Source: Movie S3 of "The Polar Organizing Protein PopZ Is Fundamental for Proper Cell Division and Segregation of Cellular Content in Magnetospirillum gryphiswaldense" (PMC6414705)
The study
The authors delete, overproduce, tag or swap the gene for PopZ in Magnetospirillum gryphiswaldense, an alphaproteobacterium that carries chains of magnetite crystals (magnetosomes) acting as an internal compass and swims with flagella. They then examine the cells, including how they swim.

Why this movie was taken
It is part of the motility tests of the popZ deletion strain (ΔpopZMgr). Live cells in liquid are filmed by dark-field video microscopy (200× magnification) at 24°C in a homogeneous 400 µT magnetic field. There is one panel and no fluorescent marker: grey level is scattered light, so objects look bright on a dark background. The red arrow labelled B gives the field direction, magnetic north to south (pointing right). Recorded at 25 fps; no clock is printed, and about half of the file's frames are repeats, so the exact time per file frame is unsure. Scale bar 20 µm. No wild-type cells are shown.

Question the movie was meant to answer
How do cells of this strain move, and how are they oriented relative to the magnetic field?

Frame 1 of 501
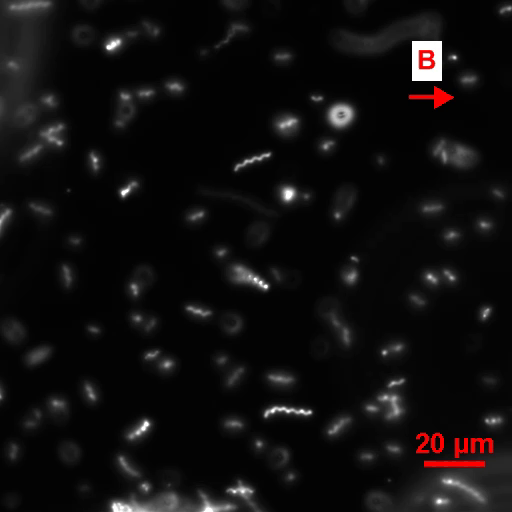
The cells here are *Magnetospirillum gryphiswaldense*, helical bacteria that normally carry a flagellum at each pole and a chain of magnetite crystals along the cell axis. The field exerts a passive torque on the chain, turning the cell parallel to B, while the flagella supply thrust and can reverse it. The applied 400 µT is roughly ten times Earth's field, so a cell with a coherent chain should align readily. PopZ is a polar scaffold; in *Caulobacter* it tethers the chromosome's centromere region and helps position division. Deleting it could therefore affect swimming through division, polar flagella or chain placement, and the movie tests the combined outcome.

The population is uneven in length. Many cells are only about 4–6 µm long, but some corkscrew-shaped ones reach roughly 12–16 µm with no obvious constriction, consistent with delayed or failed division, though end-to-end unseparated cells are possible. Several cells sit in branched clumps. Orientation is mixed: the longest sharp spirillum lies nearly along B, as do various short cells, while others are oblique or almost perpendicular. Alignment thus looks incomplete, perhaps because some cells are weakly magnetic, stuck or turning. Dim rings and blurs are probably out-of-focus objects. One frame cannot show who is swimming, and without wild type, none of this can yet be assigned to PopZ loss.

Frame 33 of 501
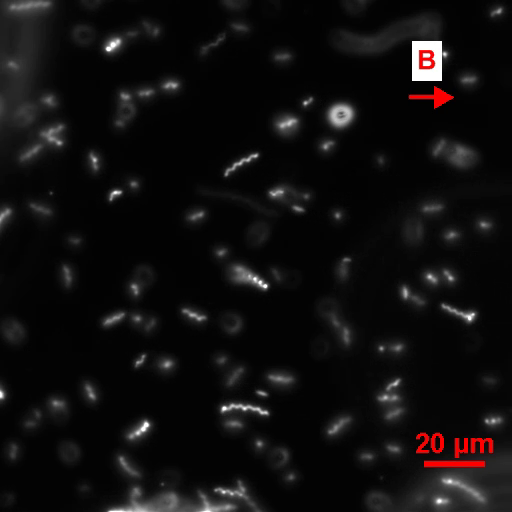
Both active swimmers and stationary cells are present, and the swimmers ignore any single preferred direction. The longest spirillum slides about 14 µm antiparallel to B with its axis along the field; its bent leading end swings from side to side, as expected of a rigid helix rolling against its flagella. A second long cell enters from the downfield side, also heading against B. Among short cells, one runs about 46 µm against B, another roughly with it, and one swims about 30 µm nearly perpendicular to it, its axis pointing along its path. Such fast, opposed and crossing tracks cannot come from bulk flow alone and show flagellar thrust. The perpendicular swimmer is free yet unaligned, so its magnetic moment is probably weak, or another torque outweighs it.

Short runners cover several times more distance per frame than the longest cell, plausibly because polar flagella push against less drag. Many crosswise cells never move or turn; they are probably stuck, so their angles say little about magnetism.

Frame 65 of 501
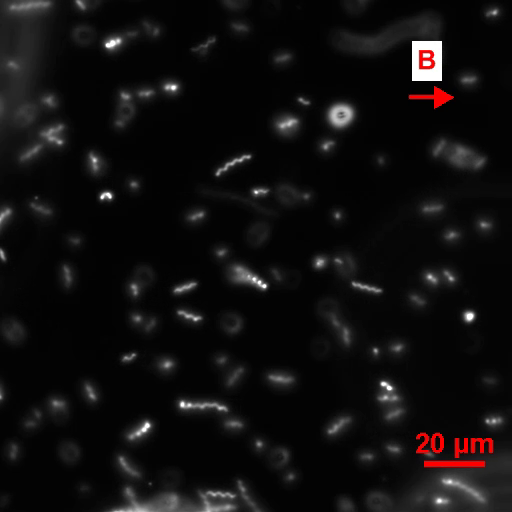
Swimming in opposite directions continues, with no reversals among the long runners: each holds its heading, so its flagella keep thrusting one way. The longest spirillum again covers about 14 µm against B, its bent leading end still swinging as it rolls. The second long cell, about 10 µm, travels nearly 30 µm against B, twice as far, so long cells differ in propulsion too. Short cells are much faster: one runs about 51 µm against B some 12° off the axis, another about 49 µm with B at roughly 20°, and a third enters with B, bends through about 90° and then swims nearly perpendicular to it. A field that dominated steering would not permit that bend.

A shorter helix meanwhile swims about 25 µm with the B component of its path, its axis and track staying 20–30° off the field; weak magnetic torque is a likely explanation, though surface interactions could also hold it there. Several loose cells creep a few micrometres against B, one sliding obliquely to its own axis, so slow drift adds to that motion. Many cells remain fixed.

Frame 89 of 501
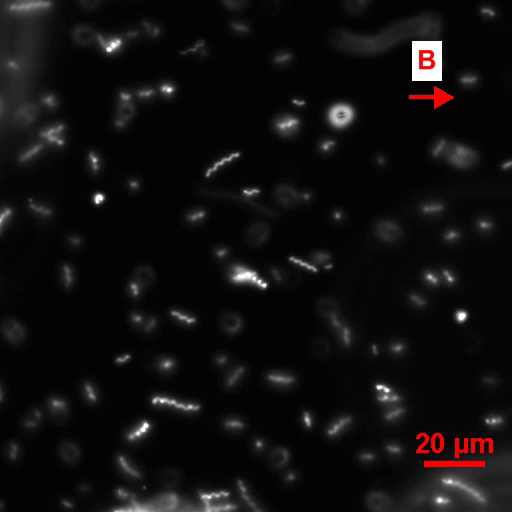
Swimmers continue on headings the field does not dictate. One short cell enters and covers about 31 µm at roughly 65° to B, and another comes in past a bright clump, about 16 µm at some 60°, each with its axis close to its path. Both are free to move, so their magnetic torque is probably too weak to turn them, as it would be with few or poorly aligned magnetite crystals. In contrast, a third short cell leaves the field of view almost exactly antiparallel to B. The 10 µm cell advances about 22 µm, mostly against B, still tilted some 20° as it passes close to another cell; the field has not restored it. The tilted helix swims about 19 µm in the B direction until it overlaps a stationary clump, so whether it stops is unclear.

Loose cells shift together by 2–4 µm against B, some sideways to their axes, which supports slow drift. The longest spirillum's 9 µm advance therefore slightly overstates its propulsion. No long runner reverses.

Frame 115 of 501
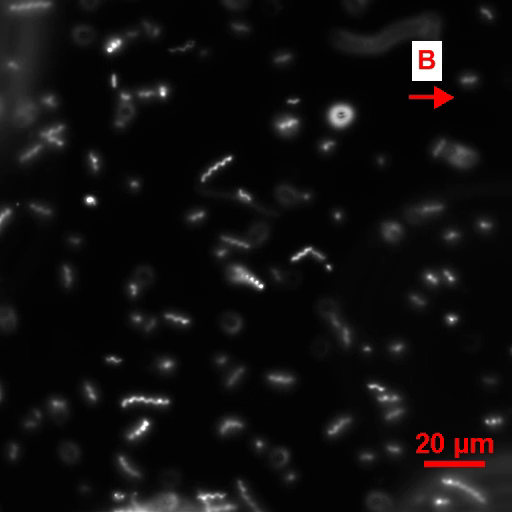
Flagellar swimming carries these cells through turns the field does not correct. A short cell heading well across B sweeps a smooth arc of more than 100°, briefly running against B and then curving more than 30° past it before reaching another cell. A strong magnetic torque should have held it near the axis; circling near a surface, as seen in other flagellated bacteria, would fit if its moment is weak. The short cell that reached the bright clump slips past its edge and swims on crosswise about 9 µm, so it was never attached and moves freely without aligning.

The tilted helix emerges from the clump it overlapped and continues, still about 25–30° off B. The 10 µm cell covers some 23 µm mostly against B, still tilted about 20°, so the field has barely straightened it.

The longest spirillum stays close to the field axis and advances about 10 µm against B, while its bent end completes nearly four swings, one about every seven frames, consistent with steady body rolling rather than reversal.

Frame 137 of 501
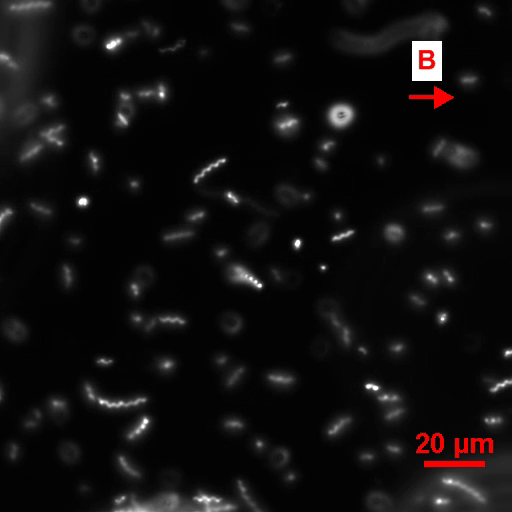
Swimming cells keep turning for reasons other than the field. The 10 µm cell advances about 18 µm against B on a shallow arc, and its axis swings from just under 20° on one side of the field, through parallel, to about 10° on the other. Magnetic torque vanishes at alignment and inertia is negligible at this scale, so overshoot implies another torque, probably flagellar or surface-related. A fast short cell meanwhile covers about 32 µm on a nearly straight course some 34° off antiparallel.

The tilted helix swims about 15 µm past a loose cell and stays 20–25° off B. The loose cell shifts roughly 7 µm against B, more than the 2–3 µm drift elsewhere, turns, and ends compact and bright, probably tipped out of plane. Flow from the helix could have moved it, but so could its own flagella.

A short crosswise swimmer covers about 13 µm to a clump. A long spirillum drifts sideways with its axis still 35–40° off B; being apparently unstuck, it suggests a weak moment. The longest spirillum advances about 7 µm, partly by drift, and meets a short cell.

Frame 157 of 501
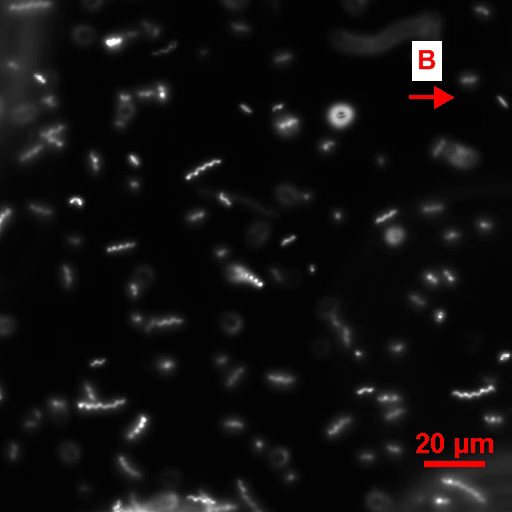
Most short swimmers are still steered by their flagella more than by the field. One slips past a clump and continues about 14 µm nearly perpendicular to B; another runs roughly 20 µm at about 55–60° to it; a third covers about 31 µm while holding some 35° off antiparallel, each with its axis along its path. The tilted helix advances about 15 µm and stays 20–26° off B, while the 10 µm cell swims 19 µm against B on a straight track about 10° off.

The loose cell the helix passed keeps swinging back and forth through 50° or more every nine frames or so, at times compact as if tipped, though the helix has left. Passive motion would stop almost at once at this scale, so its own flagella probably drive it.

Some long cells lie nearer the field axis. A newly entering 14 µm spirillum settles from about 15° to under 10°, but its bend flips as it rolls, which could account for part of that. The drifting long spirillum swings from about 36° to 28°, compatible with weak magnetic torque, though flow or surface effects remain possible.

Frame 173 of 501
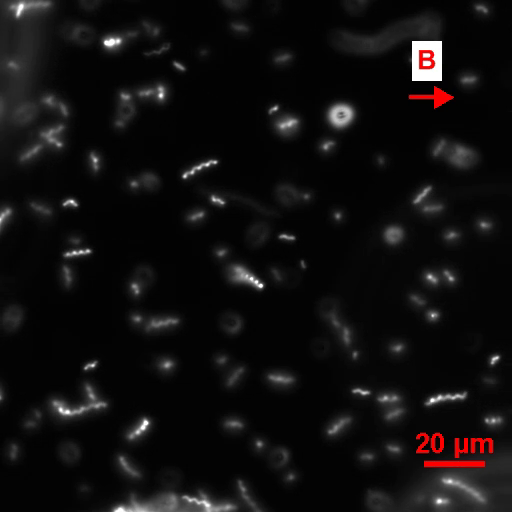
Swimming still overrides whatever pull the field exerts. The helix that had held 20–26° off B advances about 13 µm and then swings to roughly 44° as it nears another cell. Contact or surface forces may have turned it, but magnetic torque did not prevent this. The fast short cell runs about 26 µm more at roughly 32° from antiparallel, having barely turned toward B since it came into view, and another crosses a blurred neighbour at about 50°.

One short cell blurs into a broad disc as it leaves the focal plane, which supports reading other dim discs and rings as out-of-focus cells. The loose cell beside the helix's old path keeps rocking almost in place without net progress.

Some cells do approach the axis. The 10 µm cell eases from about 10° to 7° while swimming 14 µm, and the drifting spirillum loses only a few degrees. A short loose cell turns from about 50° to under 30°, consistent with weak magnetic torque, although body rolling could contribute.

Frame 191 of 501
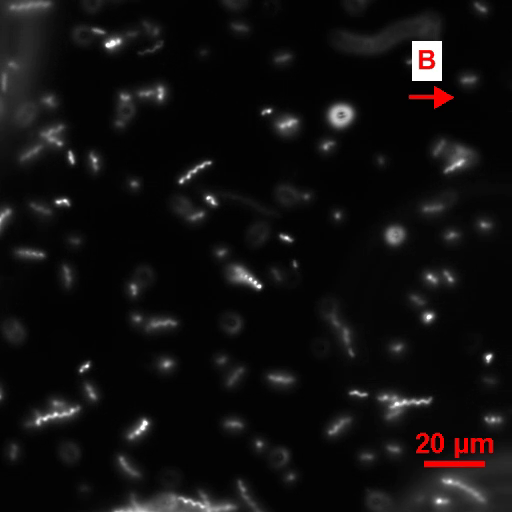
Headings set by the flagella still differ widely from cell to cell, and one hint of magnetic alignment has weakened. The drifting spirillum turns back from about 24–27° to 33°, so its earlier swing toward the field is better explained by flow, surface effects or rolling than by steady magnetic torque. The 10 µm cell swims about 16 µm against B and passes through parallel again, ending 5–8° on the other side. Its axis thus wanders around the field direction without settling, as expected if alignment is weak against flagellar or hydrodynamic turning.

Two short cells run about 17 and 24 µm almost perpendicular to B, while the fast cell that had held some 33° off antiparallel covers nearly 30 µm more and its course eases to about 23°. The tilted helix swims about 15 µm at some 40°, then returns to near 30° beside an out-of-focus cell; weak torque or that encounter could explain the turn. The longest spirillum slides about 9 µm, clearing the short cell it met, with its bent end still swinging. No long runner reverses.

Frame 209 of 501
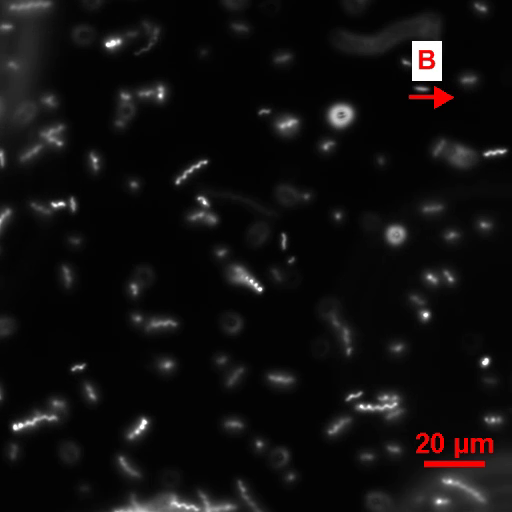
Cells differ in how closely they follow the field. Two fast short cells run almost straight against B, about 30 µm and 27 µm, within roughly 10° of the axis, as expected if their magnetite chains are coherent. But one of them is the fast cell that had swum for a long distance 30–35° off before easing onto the axis, too slow a turn for a strong moment, so chance headings are possible. Meanwhile another short cell swims about 26 µm perpendicular to B, axis along its path, without turning.

The tilted helix clears its out-of-focus neighbour, advances about 14 µm with B, and its axis falls from about 30° to about 10°. Magnetic torque could be restoring it once the obstruction is gone, but release from contact would look similar. The 14 µm spirillum slides 11–12 µm against B and ends nearly parallel; the 10 µm cell leaves the field of view still close to axial.

Barely advancing loose cells disagree: one turns toward the axis, another away, and the rocking cell swings crosswise. Net propulsion thus persists both ways along B, with no reversal among the long runners.

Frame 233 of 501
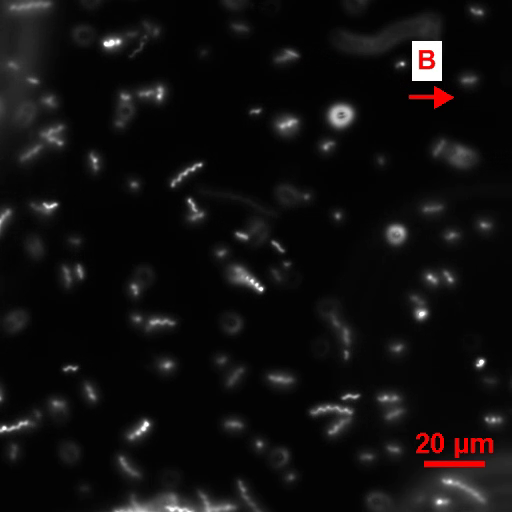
Propulsion still works in both directions along B and across it, so alignment remains loose rather than absent. A short cell runs about 45 µm against B on a nearly straight track some 14° off the axis and is crossing a stationary cell at the end; weak magnetic torque or simple flagellar persistence could both give this course. Meanwhile another short cell swims about 22 µm almost perpendicular to B, axis along its path, with no visible correction, and a neighbour that had been swimming perpendicular bends to roughly 55–60°. A third comes back into focus and moves about 11 µm with B, tilted 25–30°, so free cells do not head only one way.

The 14 µm spirillum advances about 15 µm and stays close to axial, with a bow in its body. The longest spirillum is leaving the field of view against B, and the tilted helix has left with B. The drifting spirillum remains near 35°.

The loose rocking cell swings between roughly 15° and crosswise with little progress, probably turned by its own flagella without effective thrust.

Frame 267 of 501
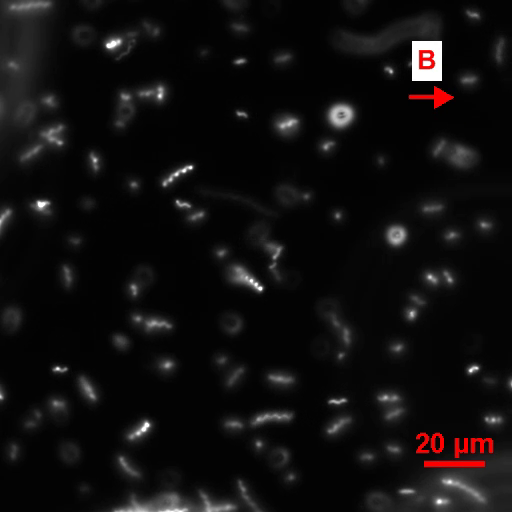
Flagellar thrust carries cells fast along the field in both directions as well as across it. One short cell covers about 69 µm with B within roughly 10° of the axis, the longest single run so far, while others run antiparallel, one about 35 µm within 10°. Coherent magnetite chains would give such courses, though straight swimmers could take them by chance. The 14 µm spirillum advances about 19 µm against B, of which roughly 3–4 µm is drift, while its bow repeatedly flips as the body rolls; its length does not prevent steady propulsion. The cell crossing a stationary neighbour swims straight on and out of the field of view, so that contact did not hold it.

Other free cells stay far off axis. One continues about 35 µm at 65–75° to B, and another swims about 26 µm while its path bends from nearly 70° to about 50° before it blurs out of focus, which weak torque or curved swimming could produce. A further short cell moves roughly 9 µm with B to the rocking cell. The drifting spirillum is still 32–35° off B, its torque weak or opposed.

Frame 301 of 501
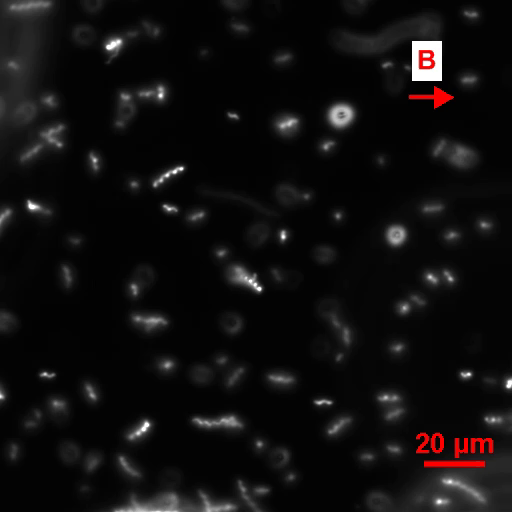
The flagella drive closely field-aligned runs in opposite directions, alongside crosswise swimming. One short cell covers about 48 µm antiparallel to B, axis and path within a few degrees of the field, while the fast downfield runner adds about 50 µm with B within some 10° before it blurs. Coherent magnetosome chains would give this, though straight swimmers could take these headings by chance. The 14 µm spirillum also stays near axial, sliding about 18 µm against B past a stationary short cell while its bow keeps flipping as it rolls.

Other cells run with B, against the drift. The short cell that had blurred now travels nearly 29 µm as an out-of-focus disc, its course easing from about 50° to 20° off the field, confirming that some discs are live swimmers. The cell that had reached the rocking cell passes it and blurs downfield, while the rocker keeps reorienting, briefly compact as if tipped. The steep swimmer passes its crosswise neighbour and continues over 20 µm nearly perpendicular to B. The drifting spirillum holds near 30°, so alignment remains uneven between cells.

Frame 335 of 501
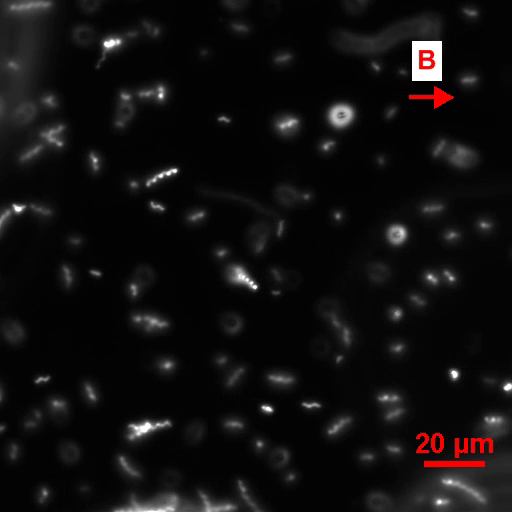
A swimmer that had run straight against B now curves smoothly away through more than 90° until it heads across it, so its earlier axial course was not held by a strong magnetic torque; circling near a surface would explain such a turn. Another short cell covers roughly 55 µm at about 45° from antiparallel before blurring, its torque probably weak as well.

Other swimmers go with B, against the drift: a sharp short cell covers some 35 µm at about 27° to the field, while a dim disc moves nearly 25 µm at a similar angle and sharpens into a compact bright cell as it enters the focal plane.

The 14 µm spirillum slides about 20 µm against B, still nearly axial and partly by drift, until it overlaps an oblique cell. The drifting spirillum eases to about 25°.

A body only 2–3 µm long reaches a beaded cell, crosses its tip and moves about 4 µm away on the other side. It had drifted in from downfield, so it was not released by the beaded cell. Its size would fit a minicell, but a short cell seen partly end-on would look similar.

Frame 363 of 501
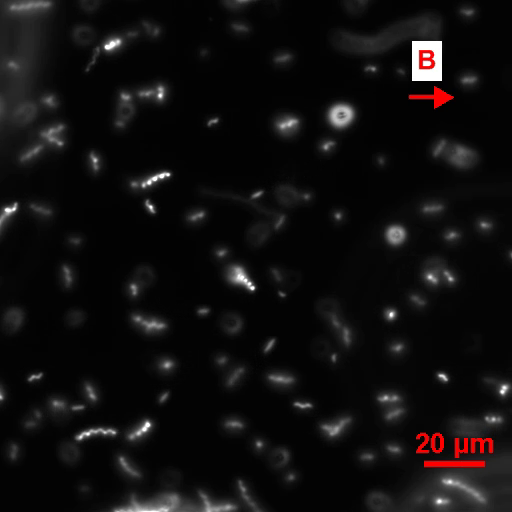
Flagella drive fast runs in opposed directions, many well off the field axis. One short cell swims about 52 µm at roughly 32° from antiparallel on a nearly straight track. Two others cover nearly 40 µm each along opposite courses at about 50–55° to the field, so strong alignment is still missing in these freely moving cells. One of them is the swimmer that had curved off its antiparallel run: it returns from a dim disc to a sharp cell while still heading across B, so no magnetic torque has brought it back.

Another short cell runs about 37 µm with B, against the drift, at 20°, then bends almost parallel, as weak magnetic torque or ordinary curved swimming could produce. A further cell swims roughly 20 µm with B to an oblique cell.

The 14 µm spirillum slides clear of its oblique neighbour, advancing about 18 µm against B without sticking or visibly changing speed. The tiny body that had drifted past the beaded cell creeps 2 µm with B, against the drift, while turning, so it may be weakly motile.

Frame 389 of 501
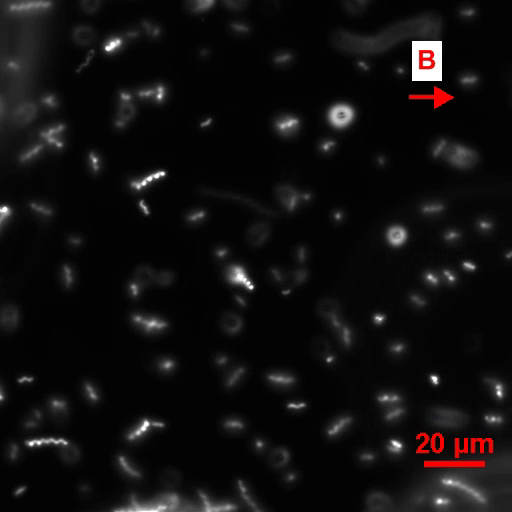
Individual flagella-driven cells bend both toward and away from the field axis, so magnetic torque does not consistently set their curvature. The short cell that had run about 30° off antiparallel turns smoothly through more than 90° in some 25 frames, curving across B and round the far side of the bright clump until it heads partly with the field. Another runs about 30 µm across B, steepening from about 60° to almost perpendicular. A third swims about 56 µm past a beaded cell and beneath the 14 µm spirillum; its course eases from roughly 41° off antiparallel to about 22°, then widens again to nearly 38°. Weak magnetic moments with surface-related or flagellar turning would fit all three paths.

Swimming with B, against a 2–3 µm drift, is also common. A short cell covers about 26 µm within roughly 12° of the axis overall, while a dim disc moves some 32 µm at about 24°. The cell that had reached the oblique neighbour swims on about 20 µm to another cell, so that contact was not lasting attachment. The 14 µm spirillum still advances about 16 µm against B, near axial and without reversing.

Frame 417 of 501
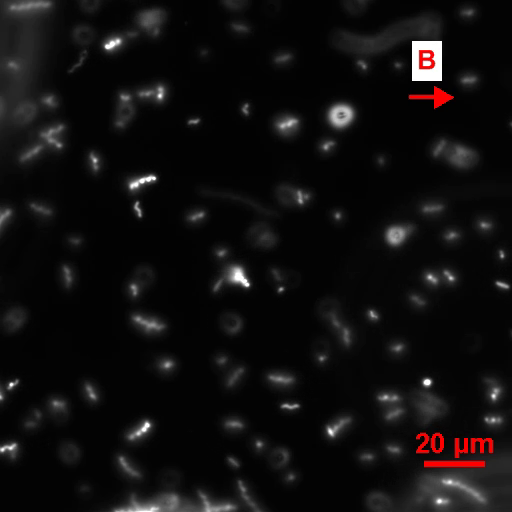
Flagella again push cells off the field axis, and several curve away from it. The short cell that swung round the bright clump continues about 53 µm while its course steepens from roughly 45° to nearly 70° relative to B, ending at an oblique cell. The swimmer that had been heading across B curves on through antiparallel and beyond, passing the clump from the other side. The cell that had reached another oblique cell departs from it and covers about 27 µm with B, bending from about 20° to 40°. Aligning torque alone would reduce these angles, so another torque, probably flagellar or surface-related, outweighs weak moments here. A third short cell runs over 30 µm nearly perpendicular to B.

A fourth swims about 12 µm with B, its axis wobbling between roughly 30° and parallel, so single-frame angles are partly swimming wobble. The 14 µm spirillum moves about 16 µm against B and is leaving the field of view, having never reversed. A drifting short cell shrinks to a round bright spot as it tips end-on, turning out of the field plane without visible propulsion.

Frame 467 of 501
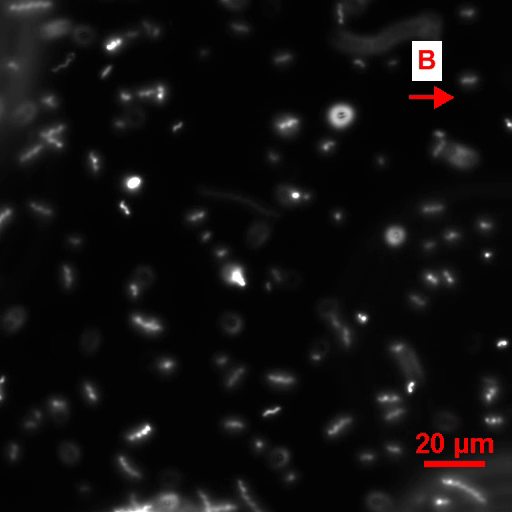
Cells now tilt out of the field plane as well as swimming off axis, a further sign that magnetic torque holds many of them only loosely. The long spirillum that has drifted obliquely to B foreshortens from about 10 µm to a compact bright oval of under 7 µm as it tips upward. The short cell that had become a round spot lies down again, almost crosswise, so its tipping was reversible. The rocking cell still alternates between end-on and flat with little net travel, probably turned by its own flagella.

Thrust persists in free cells, on courses that curve strongly. A crosswise swimmer makes a tight U-turn of nearly 180° and then keeps circling with a radius near 5–7 µm, which the field does not stop. Another hooks round through more than 90° and then runs about 40 µm almost antiparallel to B. A dim disc swims about 42 µm with B, sharpening into a near-axial short cell before fading again. The swimmer that had passed the bright clump runs on at about 45° from antiparallel. A drifting short spirillum meanwhile rotates from nearly parallel to roughly 20° off B.

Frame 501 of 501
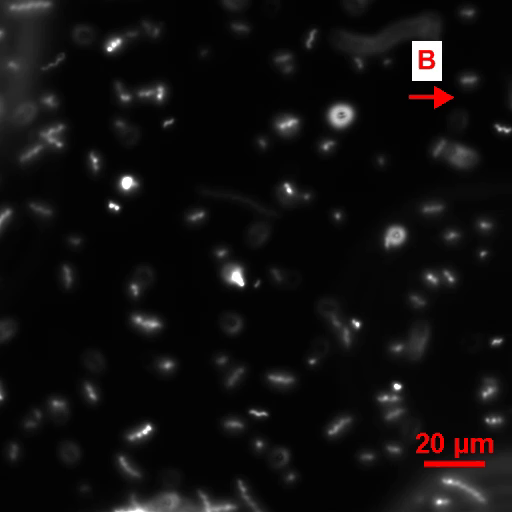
Flagellar swimming carries two short cells round loops, a clear sign that the field does not steer every swimmer. One covers about 40 µm, starting partly with B, curving across it, then running against B and turning crosswise beside a stationary disc, more than 180° in all on a radius near 9 µm. The other, slightly out of focus, stays in one small region and completes about one full circle on a radius of 5–7 µm, taking some 36 frames. Each keeps one turning sense, as expected of circling beside a surface, and a full circle is possible only if that turning outweighs the magnetic torque when the cell lies across B. These are smooth turns, not flagellar reversals.

Another short cell runs about 40 µm at roughly 25° from antiparallel, and others swim with B or steeply across it. The drifting short spirillum swings through parallel to roughly 10° on the other side. The rocking cell still alternates between end-on and flat, ending oblique.

Overall, these ΔpopZ cells swim both ways along B and across it, with uneven alignment. Without wild type, the movie cannot attribute that to PopZ loss.

